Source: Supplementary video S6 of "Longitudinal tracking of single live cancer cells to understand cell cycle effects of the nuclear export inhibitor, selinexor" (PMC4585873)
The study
The authors follow single live human HT1080 fibrosarcoma cells by long time-lapse microscopy, relating cell cycle stage to what each cell does after drug treatment. Besides selinexor, they use well-known drugs as references.

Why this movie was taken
It is one of the reference-drug movies. Non-synchronized cells received 10 µM etoposide, which locks topoisomerase II onto DNA. The cells stably express the FUCCI cell cycle reporters: red (mKO2-hCdt1) marks G1-phase; red and green together (yellow) marks early S-phase; green alone (mAG-hGeminin) marks later S-phase, G2-phase and mitosis until anaphase, when the green probe is degraded. Fluorescence is overlaid on phase-contrast (grey). Single panel; the representative cell to follow is in the centre of the field and was in G1-phase when treated. Neighbouring cells are partly visible. Frames are 10 min apart; the printed clock runs from 0 h to 18 h. No scale is given.

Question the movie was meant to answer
How does a cell treated with etoposide in G1-phase behave over time, in its FUCCI colours and its shape?

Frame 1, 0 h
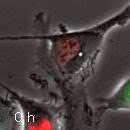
The central HT1080 fibrosarcoma cell is in G1, flattened and well attached. It spreads a thin sheet of cytoplasm around its nucleus and lies against a long, narrow process that runs past it on both sides and may belong to it or to a neighbour. Its nucleus holds the hCdt1 reporter with no evident geminin reporter; the dark patches inside are probably nucleoli, where the probe is sparse.

The two probes report opposing ubiquitin ligases. In G1, APC/C-Cdh1 destroys geminin while Cdt1 persists; once S-phase begins, APC/C-Cdh1 is off, so geminin accumulates, and SCF-Skp2 removes the Cdt1 probe. The neighbours confirm that the population is unsynchronized: one nucleus carries much stronger hCdt1 signal, another only geminin, placing it in S, G2 or early mitosis. The central cell's weaker hCdt1 could mean that it divided recently and is still accumulating probe, or simply that it expresses less; one frame cannot tell.

Topoisomerase II normally cuts and reseals DNA to relieve tangles. Etoposide blocks resealing, and the trapped complexes can become double-strand breaks, especially when polymerases run into them. HT1080 cells are reported to have wild-type p53, so this cell might arrest in G1 through p21, enter S-phase and stall later, or die. At 0 h its shape shows no sign of injury.

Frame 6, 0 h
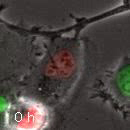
The central cell stays in G1 and keeps remodelling its attachments. Across these six frames (about 50 min, though the clock still rounds to 0 h), its nucleus holds a nearly steady hCdt1 signal with no evident geminin, so it has not visibly begun S-phase. That is not yet evidence of arrest: an untreated G1 cell could look the same, and p21 would need longer to build up. Any ATM signalling from trapped topoisomerase II would be invisible here.

The cell body draws away from the long process along its margin, opening a gap still bridged by short strands, while its opposite edge becomes a smooth, broad lamella. Probably ordinary actomyosin-driven motility continues, and the nucleus changes outline as the cell shifts.

The strongly hCdt1-positive neighbour contracts into a bright-rimmed, rounded shape. Its G1 reporter argues against mitotic rounding; loosened adhesion or early injury are possible, but no fragmentation or sustained blebbing is evident.

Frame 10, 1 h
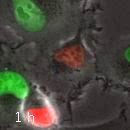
The central cell may be starting to leave G1. Its hCdt1-positive nucleus gradually takes on a faint geminin contribution, most noticeable in the last two frames. If this grows, APC/C-Cdh1 has switched off and early S-phase has begun, meaning etoposide has not held the cell at the G1/S boundary. The shift is still small, and overlap with a neighbour's thin, weakly fluorescent cytoplasm could mimic it.

The cell stays attached and motile. Its broad upper part narrows to a tapered stalk where it had joined the long process, and its nucleus becomes more triangular, probably because cytoskeletal tension is redistributed as neighbours move closer. The nucleus shows no condensation or fragmentation.

The rounded hCdt1-positive neighbour stretches into a teardrop by the end, which weakens my earlier suggestion of injury and favours reversible contraction. The geminin-positive cell against it has a curved, indented nucleus, and another has discrete nucleolar voids; both are in interphase, in S or G2.

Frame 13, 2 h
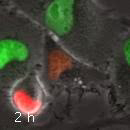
The central cell is probably edging from G1 into S-phase despite etoposide. Its nucleus shifts a little further toward a mixed hCdt1-geminin signal and is most mixed at 2 h. That modestly strengthens the earlier hint that APC/C-Cdh1 is switching off, but the geminin share is still small and a neighbour's weakly fluorescent cytoplasm lies close by. If replication has started, forks could now run into trapped topoisomerase II; no damage is visible.

The cell gives up its upper stalk early in the interval and pulls that margin into a smooth, taut edge, as expected when actomyosin tension spans the remaining attachments. Its nucleus deforms along with it, from a triangle to an indented shape. The bright granules gathering beside the indentation are probably vesicles or lipid droplets, not apoptotic fragments, since the nucleus stays intact.

The strongly hCdt1-positive neighbour remains in G1 and keeps its teardrop shape, while its nucleus curves into a crescent around a clear area, possibly the centrosome-Golgi region.

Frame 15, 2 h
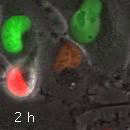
The central cell is now more convincingly passing from G1 into early S-phase. In about 20 min its nucleus gains more geminin while hCdt1 persists, continuing the trend of the past hour. The mixed signal follows the nuclear outline even as the cell shifts among its neighbours, making overlap with a neighbour's cytoplasm a less likely explanation. Geminin is therefore probably escaping destruction as APC/C-Cdh1 shuts off, while SCF-Skp2 has yet to clear much Cdt1 probe. Any p53-p21 response to etoposide has not visibly blocked this step, though FUCCI cannot show whether forks are advancing or stalling.

The nucleus changes from an angular, tilted shape to a broader one with a concave lower edge, and the bright margin alongside it curves toward the geminin-positive neighbour. Probably cytoskeletal pull and crowding reshape it; it remains intact.

The strongly hCdt1-positive neighbour loses its sharp teardrop taper and draws in around its crescent nucleus, probably by renewed contraction. It stays in G1 without fragmenting.

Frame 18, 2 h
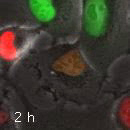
The central cell carries on into early S-phase under etoposide. Over about 30 min its nucleus gains steadily more geminin while hCdt1 remains, so the two probes now clearly coexist. The G1/S transition has therefore gone ahead without a visible block, and SCF-Skp2 has yet to clear most of the Cdt1 probe. If forks are now firing, they are probably meeting trapped topoisomerase II; in U2OS cells at this same 10 µM dose, break-associated repair foci depended mainly on replication (PMC3820710). FUCCI would not show stalling or breaks.

The nucleus loses its lower concavity and becomes a smooth-based triangle, as broad, scalloped margins appear below the cell, probably thin actin-driven lamellae. A rounded, featureless area opening beside the cell is more likely bare substrate between retreating neighbours, since it lacks any cytoplasmic texture. The central cell's adhesion and motility look unimpaired.

The strongly hCdt1-positive neighbour rounds up almost completely, then re-spreads within 10–20 min, extending a flat edge and recovering its indented nucleus. That fits reversible contraction during G1 rather than mitosis or death. Two other, flat hCdt1-positive cells approach from below.

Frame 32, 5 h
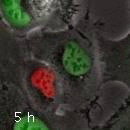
The central cell finishes its passage through early S-phase and enters the geminin-only state (later S or beyond) despite etoposide. The mixed signal shifts progressively: both probes are still obvious between 3 and 4 h, hCdt1 then fades, and by 5 h the nucleus shows essentially geminin alone. SCF-Skp2 has thus cleared the Cdt1 probe, which normally requires S-phase CDK activity, so a p53-p21 response has probably not shut CDK down. A neighbouring cell keeps strong hCdt1 beside it, so bleaching is an unlikely cause. These reporters cannot show how much DNA has been copied; forks may be slowed by trapped topoisomerase II.

The nucleus rounds from a triangle to a smooth, perhaps larger oval with several nucleolar gaps, as the cell spreads a broad, fringed lamella. No condensation is visible.

A strongly hCdt1-positive cell, probably the earlier contractile neighbour, now appears rounded for over an hour. That makes simple brief contraction less certain; sustained detachment or injury is possible, but its fate is unclear.

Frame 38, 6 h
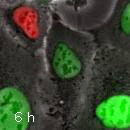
The central cell continues in the geminin-only state (S-phase or G2) and migrates while its DNA is exposed to etoposide. Its geminin signal climbs by about a quarter during the hour, with no return of hCdt1, so APC/C-Cdh1 remains off and the probe is still accumulating. The strongly geminin-positive cell that now comes close is probably further through S or G2, although expression also differs between cells. Slowed forks and checkpoint signalling would both be invisible here.

Late in the hour, neighbours on both sides shift the same way relative to this cell, so it is probably crawling past them. It pulls a taut edge beside the hCdt1-positive neighbour, and its nucleus tapers toward the apparent rear, as expected when actomyosin tension drags the nucleus along.

A bright sphere appears beside the nucleus with a smaller companion, dims and disappears within about 30 min. It could be a macropinosome or a passing fragment; the intact nucleus gives no sign of apoptosis. The hCdt1-positive neighbour stays flat and in G1. It is not the rounded hCdt1-positive cell, because both were in view together between 3 and 5 h, so the rounded cell's fate stays unknown.

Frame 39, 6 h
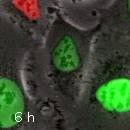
The central cell stays in the geminin-only state and keeps crawling. Its geminin signal continues a slow rise and hCdt1 does not return, so the probe is still accumulating, but the reporters do not say whether its forks are slowed or a checkpoint is active.

All the surrounding nuclei shift the same way relative to it, supporting the earlier inference that it is moving past them. Its nucleus stays tapered toward the hCdt1-positive neighbour, the apparent rear, where the taut margin shortens. On the flank facing a geminin-positive neighbour, a smooth, thin sheet with a bright curved rim appears, probably this cell's own actin-driven lamella, although the border with its neighbours is hard to trace and a gap opening as the neighbour's edge retreats could look similar. Spreading at the front while the rear draws in would mean that etoposide has left migration intact.

A ring-like body ahead of the nucleus may be a macropinosome formed by ruffling, or debris. The strongly geminin-positive neighbour keeps the same lobed nucleus, with no sign of condensation or mitotic entry.

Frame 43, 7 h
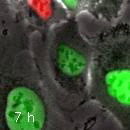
The central cell remains in the geminin-only state but loses its steady front-to-rear arrangement. Its geminin signal rises by about another tenth and is now roughly half again what it was at 5 h, while hCdt1 stays absent, so it is still in S-phase or G2 with APC/C-Cdh1 off, about 7 h into etoposide; slowed replication and normal S-phase look the same here.

The thin sheet facing the paler geminin-positive neighbour narrows to a band as a thicker, bright inner margin forms closer to the nucleus. The nucleus shortens and swings its tapered end away from the opposite flank. Probably actomyosin contraction gathers the cell body and redirects tension on the nucleus. Relative to its neighbours, the cell first keeps moving away from the hCdt1-positive cell, then begins to move back toward it, so my earlier "rear" was only temporary.

The border with the strongly geminin-positive neighbour sharpens progressively, probably because the cell edges thicken or pile up at contact. Rounded, featureless areas lie above the cell and open below it; they are probably bare gaps left as margins pull apart. Ordinary contraction and rearrangement could therefore explain this reshaping without drug injury. The nucleus shows no condensation or fragmentation.

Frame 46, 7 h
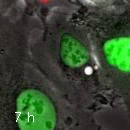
The central cell stays in the geminin-only state and appears to relax its recent contraction. Its nucleus gains a little more geminin without hCdt1 and remains smooth and tapered. The thick margin facing the paler geminin-positive neighbour stays distinct for about 20 min, then fades into a flatter sheet, probably as actomyosin tension eases and the edge re-spreads. This favours reversible motility over progressive rounding from drug injury.

The neighbours now rearrange unequally: the strongly geminin-positive cell slides up along one flank while the paler one slides the opposite way along the other without coming nearer, and the hCdt1-positive nucleus moves away, so the return toward it that I noted did not continue. The central cell's movement alone cannot explain this. The gap above narrows to a slit and closes, and dark ruffles advance over the one below, as expected when spreading cells reclaim bare substrate.

Two phase-bright spheres appear within 10 min beside the central nucleus. They could be macropinosomes or drifting fragments; the intact nucleus gives no sign that this cell is dying.

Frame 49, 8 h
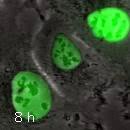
The central cell stays in the geminin-only state while neighbours press in and its contacts are rebuilt. Its geminin signal is steady and hCdt1 stays absent, so APC/C-Cdh1 remains off; S-phase progress and a damage-induced G2 delay would still look alike.

The paler geminin-positive cell now closes in, and over the last 20 min a long bright ridge rises between the two cells, probably where their margins thicken against each other. The edge that flattened earlier has thus thickened again, as expected for reversible contraction rather than progressive drug-induced rounding. On the opposite flank, the strongly geminin-positive cell slides past and the border there swings to follow it, while the central nucleus widens slightly and stays smooth.

The smaller sphere is lost first; the larger one stays close to the nucleus, shrinking and dimming until it is gone within 30 min. This favours a macropinosome losing fluid over drifting debris, though digestion of an engulfed fragment could look similar.

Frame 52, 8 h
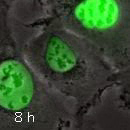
The central cell stays in the geminin-only state and spreads back into a broad, flat polygon. Its geminin signal is steady without hCdt1, so slowed replication, normal S-phase and a G2 delay still cannot be told apart. About 8 h into etoposide, its nucleus keeps a smooth taper and several nucleolar gaps, with no condensation.

The bright ridge facing the paler geminin-positive neighbour breaks down over about 20 min, mostly along its lower part, leaving a diffuse border. The margins there probably flatten as contractile tension eases, another reversible cycle. That neighbour no longer closes in. Both geminin-positive nuclei now shift in roughly the same direction relative to the central one, so this cell is probably crawling the opposite way, toward its broad sheet, with the nuclear taper trailing.

Near that tapered end, a featureless area that is probably bare substrate widens and dark strands reach across it, perhaps ruffles or retraction fibres as contacts are pulled. Both geminin-positive neighbours keep distinct nucleolar voids, so neither is visibly entering mitosis.

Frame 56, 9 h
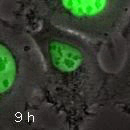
The central cell stays in the geminin-only state and regains a front-to-rear arrangement as it crawls. Geminin rises only slightly and hCdt1 is absent, so about 9 h into etoposide APC/C-Cdh1 is still off, with slowed S-phase and a G2 delay unresolved.

Both geminin-positive neighbours keep shifting the same way relative to this cell, supporting my inference that it is moving toward its broad sheet. Its polygon narrows behind: the margin facing the paler neighbour draws inward and becomes concave, while the border with the strongly geminin-positive one brightens over 30 min, then turns patchier. Probably rear actomyosin tension pulls these edges taut; the nucleus shortens and its taper swings to point backward. Ahead of it, the sheet grows granular and folds, as expected of ruffling.

A smooth, rounded, featureless area expands throughout beside the nucleus. It is probably a cell-free gap whose edges bow outward as the bordering cells pull apart, since it lacks cytoplasmic granules. A phase-bright sphere lasts only 10–20 min, perhaps another macropinosome. The nucleus remains intact and uncondensed.

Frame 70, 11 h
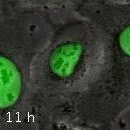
The central cell stays in the geminin-only state while it passes through a compressed, elongated shape and spreads out again. After about six hours in this state its geminin signal has roughly doubled since 5 h, with a further sixth gained over this interval, and hCdt1 has not returned, so APC/C-Cdh1 remains off. Its nucleus has also enlarged by some 15–20% since 5 h. Neither change separates normal S/G2 from a damage-induced delay.

By 10 h the cell is a narrow column with straight, bright borders on both flanks, and its nucleus is a lengthened oval, probably under actomyosin tension and pressure from neighbours. The flank facing the paler geminin-positive cell then loosens from its upper part downward. By 11 h the cell has a broad, curved margin, and its nuclear taper points the other way. The front I inferred at 9 h was therefore temporary.

The strongly geminin-positive neighbour leaves early, and the rounded gap on the other flank narrows and closes as ruffling margins cover it. The paler neighbour's nucleus recedes, then returns, large and with clear nucleolar gaps. Neither it nor the central nucleus shows condensation or mitotic entry.

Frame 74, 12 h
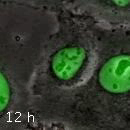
The central cell stays in the geminin-only state and gathers its spread margins back toward the nucleus. Geminin is steady without hCdt1, so APC/C-Cdh1 remains off at about 12 h of etoposide. The same nucleolar gaps persist, arguing against prophase, when nucleoli normally dissolve; normal S/G2 and a damage-induced delay still look alike.

The broad margin of 11 h first condenses into a bright band, then curves closely around the nucleus, probably as actomyosin contraction thickens the edge. The opposite border straightens and brightens, then breaks up, so tension there is probably intermittent. The nucleus loses its flattened side and becomes a smoother oval as forces redistribute.

A large geminin-positive nucleus approaches the thickened flank while the one on the other side recedes. Their partly shared shift suggests that the central cell is crawling toward the newcomer, which also moves on its own. The newcomer's size and large curved nucleolus would fit G2 delay, but without its earlier history that is only a guess.

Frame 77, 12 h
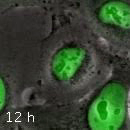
The central cell stays in the geminin-only state and re-spreads the margin it had gathered, another sign that the contraction is reversible. The thick band beside its nucleus loosens within about 10 min, then broadens into a sheet with a bright, angular rim facing the large geminin-positive neighbour. Probably actin-driven protrusion resumes as rear or cortical tension eases; the nucleus flattens along that flank, while its geminin signal and nucleolar gaps persist. Damage-induced delay and normal S/G2 remain indistinguishable.

The newcomer slides past rather than pressing in, and its nucleus lengthens, probably as it squeezes along the contact. Another geminin-positive cell, with branched nucleoli, approaches from above. Both shift in broadly the same direction relative to the central cell, so it is probably crawling the opposite way, no longer toward the newcomer as I inferred.

At the trailing side, a thin edge curls up into a rounded fold over 20 min, then shrinks to a small curl, probably a detached margin or ruffle, with uncertain ownership.

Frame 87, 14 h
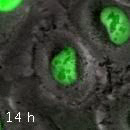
The central cell stays in the geminin-only state at 14 h, now about nine hours after losing hCdt1, so APC/C-Cdh1 remains off. It first showed geminin nearly 13 h ago. In the study's untreated cell (video S1), mitotic rounding came about 7 h after the geminin-only state began and about 9 h after geminin first appeared. This cell has outlasted both spans, so a damage-induced S/G2 delay is now the likelier reading, although one untreated cell is a thin reference. Persistent nucleolar gaps still argue against mitotic entry.

The cell exchanges its angular rim for a compact, rounded outline by late in the 13 h clock hour. The rim facing the large geminin-positive neighbour first narrows to a bright bar as that neighbour slides away, probably because cortical tension pulls in a margin losing its contact. The nucleus swings into a D shape early and largely keeps it.

The large neighbour leaves while the cell with branched nucleoli stays nearby and its nucleus turns, so each is moving on its own; the shared shift I noted did not continue. Another cell's smooth, bright edge advances alongside, then breaks into dark, granular ruffles.

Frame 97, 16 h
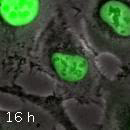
The central cell stays in the geminin-only state, now about 11 h after losing hCdt1, and it shows no sign of approaching mitosis. The study's untreated cell (video S1) rounded for mitosis about 7 h after the same point, so this cell is some 4 h overdue. APC/C-Cdh1 remains off, and the persistent nucleolar gaps and attached, uncondensed nucleus further favour a damage-induced S/G2 delay, though they do not prove it. The very bright geminin-positive neighbour also keeps nucleoli in its large, round nucleus.

The cell's contacts loosen. Early on its nucleus turns until its flat side faces a patch of granules, probably perinuclear vesicles, and then it holds that position. Smooth, featureless areas grow around the cell: one below enlarges steadily, one beside it breaks up and reforms, and a third opens late. Beside the last, the border with the branched-nucleolus neighbour splits into paired bright edges. These areas are probably cell-free gaps opened by margins pulling apart, like those that opened and closed around this cell earlier. The cell meanwhile tapers upward, probably under renewed tension.

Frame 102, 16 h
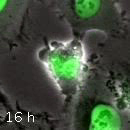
The central cell abruptly begins to die, most likely by apoptosis, while still geminin-positive and without having visibly entered mitosis. For about 40 min it stays attached with an intact, nucleolated nucleus, while the smooth area below merges with its neighbour into one long gap. Then, within 10 min, its flat sheets collapse into a small, bright-rimmed body with several round blebs, leaving a tapered tail still attached. The bare space left behind supports reading those smooth areas as cell-free gaps.

The geminin signal becomes ragged and indented within a smaller outline, and its nucleolar gaps blur, as expected if the nucleus is compacting; much of its apparent brightening comes from the overlaid phase halo of the rounded cell. Mitotic rounding would also keep geminin, but the blebs and irregular nucleus argue against it: the study's untreated cell (video S1) rounds smoothly, with evenly spread geminin. Probably unrepaired topoisomerase II breaks have led to caspase activation; in other apoptotic cells, caspase-cleaved ROCK1 drives actomyosin contraction and blebbing (PMC8087448). Caspases are not reported here. The geminin-positive neighbours remain flat, so commitment varies between cells.

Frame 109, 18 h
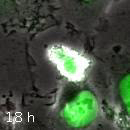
The central cell completes its death within about an hour, strengthening the case for apoptosis from S/G2 rather than mitotic rounding. Blebs first cover the whole body and break up the attached tail. Over the next 20–30 min they become smaller and draw in, and the body then compacts into an irregular, strongly phase-bright remnant that hardly changes over the last 20 min. Early on, actomyosin contraction probably drives blebbing; water loss and condensation would then make the remnant refractile.

Geminin contracts to a small core without being lost, with a fainter patch at the granular end, possibly a nuclear fragment or leaked probe. The core fits nuclear condensation, although the bright phase signal may mask its edges. Retained probe suggests that the plasma membrane has not fully ruptured, and no anaphase or hCdt1 return appears.

The nearest geminin-positive neighbour moves up against the remnant, its nucleus becoming indented but keeping nucleoli. Thus etoposide allowed this G1-treated cell through G1/S, then probably killed it after a prolonged S/G2 without division.

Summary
FUCCI reports opposing ubiquitin ligases: APC/C-Cdh1 removes geminin in G1, and SCF-Skp2 removes Cdt1 once S-phase begins. Etoposide traps topoisomerase II on DNA, which can produce breaks during replication; in U2OS cells at 10 µM this route dominated (PMC3820710). The central HT1080 cell starts in G1, flat, with hCdt1 alone. Geminin appears faintly at about 1.5 h, coexists clearly with hCdt1 from late in the 2 h clock hour to 4 h, and is essentially alone by 5 h. The cell therefore passes G1/S under the drug.

For nearly 12 h more it stays geminin-positive, with nucleolar gaps and no visible mitotic entry, while it crawls, contracts and re-spreads among its neighbours and gaps open and close around it. Geminin roughly doubles between 5 and 11 h and then nearly levels off. The study's untreated cell (video S1) needs only about 7 h from the geminin-only state to mitotic rounding, so this cell is probably delayed in S/G2, but DNA content and checkpoint activity are not reported. Late in the 16 h clock hour its sheets collapse within 10 min into a blebbing body. By 18 h it is a compact, phase-bright remnant still holding geminin, most likely after apoptosis. Neighbouring geminin-positive cells remain attached.

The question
The movie answers this clearly for one cell's colours and shape, and only partly for mechanism. Treated in G1 (0 h frame), the cell progresses to a mixed signal (2 h), then geminin alone by 5 h (7 and 12 h frames). It never visibly divides or regains hCdt1. It stays spread and motile, changing shape reversibly, until it abruptly collapses and blebs late in the 16 h hour, leaving the 18 h remnant. Thus it leaves G1 and probably dies by apoptosis from S/G2, well past the time at which the untreated cell divides. With one cell per condition and no caspase or DNA-damage marker, the movies cannot prove that etoposide caused the delay or death, nor that other G1-treated cells behave alike.

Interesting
1. The central nucleus's geminin rises about twofold from 5 to 11 h and its area by 15–20%, then both change little until collapse. In the untreated cell the nucleus grows by about 60% over the geminin-only period. The stunted growth could reflect stalled replication, but an aphidicolin-treated cell (video S4), with its replicative polymerases inhibited, also gains geminin and enlarges its nucleus, so neither measure reports DNA synthesis. Confidence is high for the rise, low for its meaning. EdU and DNA content in the same cells would test it.

2. The aphidicolin-treated cell stays geminin-positive and attached for more than 30 h, whereas this cell dies within 17 h of etoposide. Trapped topoisomerase II, rather than a long S-phase arrest alone, may be what kills. Confidence is low, with one cell each. Adding aphidicolin before etoposide, with γH2AX and a caspase reporter, would test whether replication is needed for death.

3. Gaps around the cell open from 14 to 16 h before the collapse, but similar gaps opened and closed at about 3, 6 and 9 h without harm. Loosened contacts are therefore a poor sign of coming death, and the commitment is probably internal and abrupt. Confidence is moderate. A live caspase-3 reporter with membrane and adhesion markers would order the events, and caspase or ROCK inhibition would test what drives the collapse.

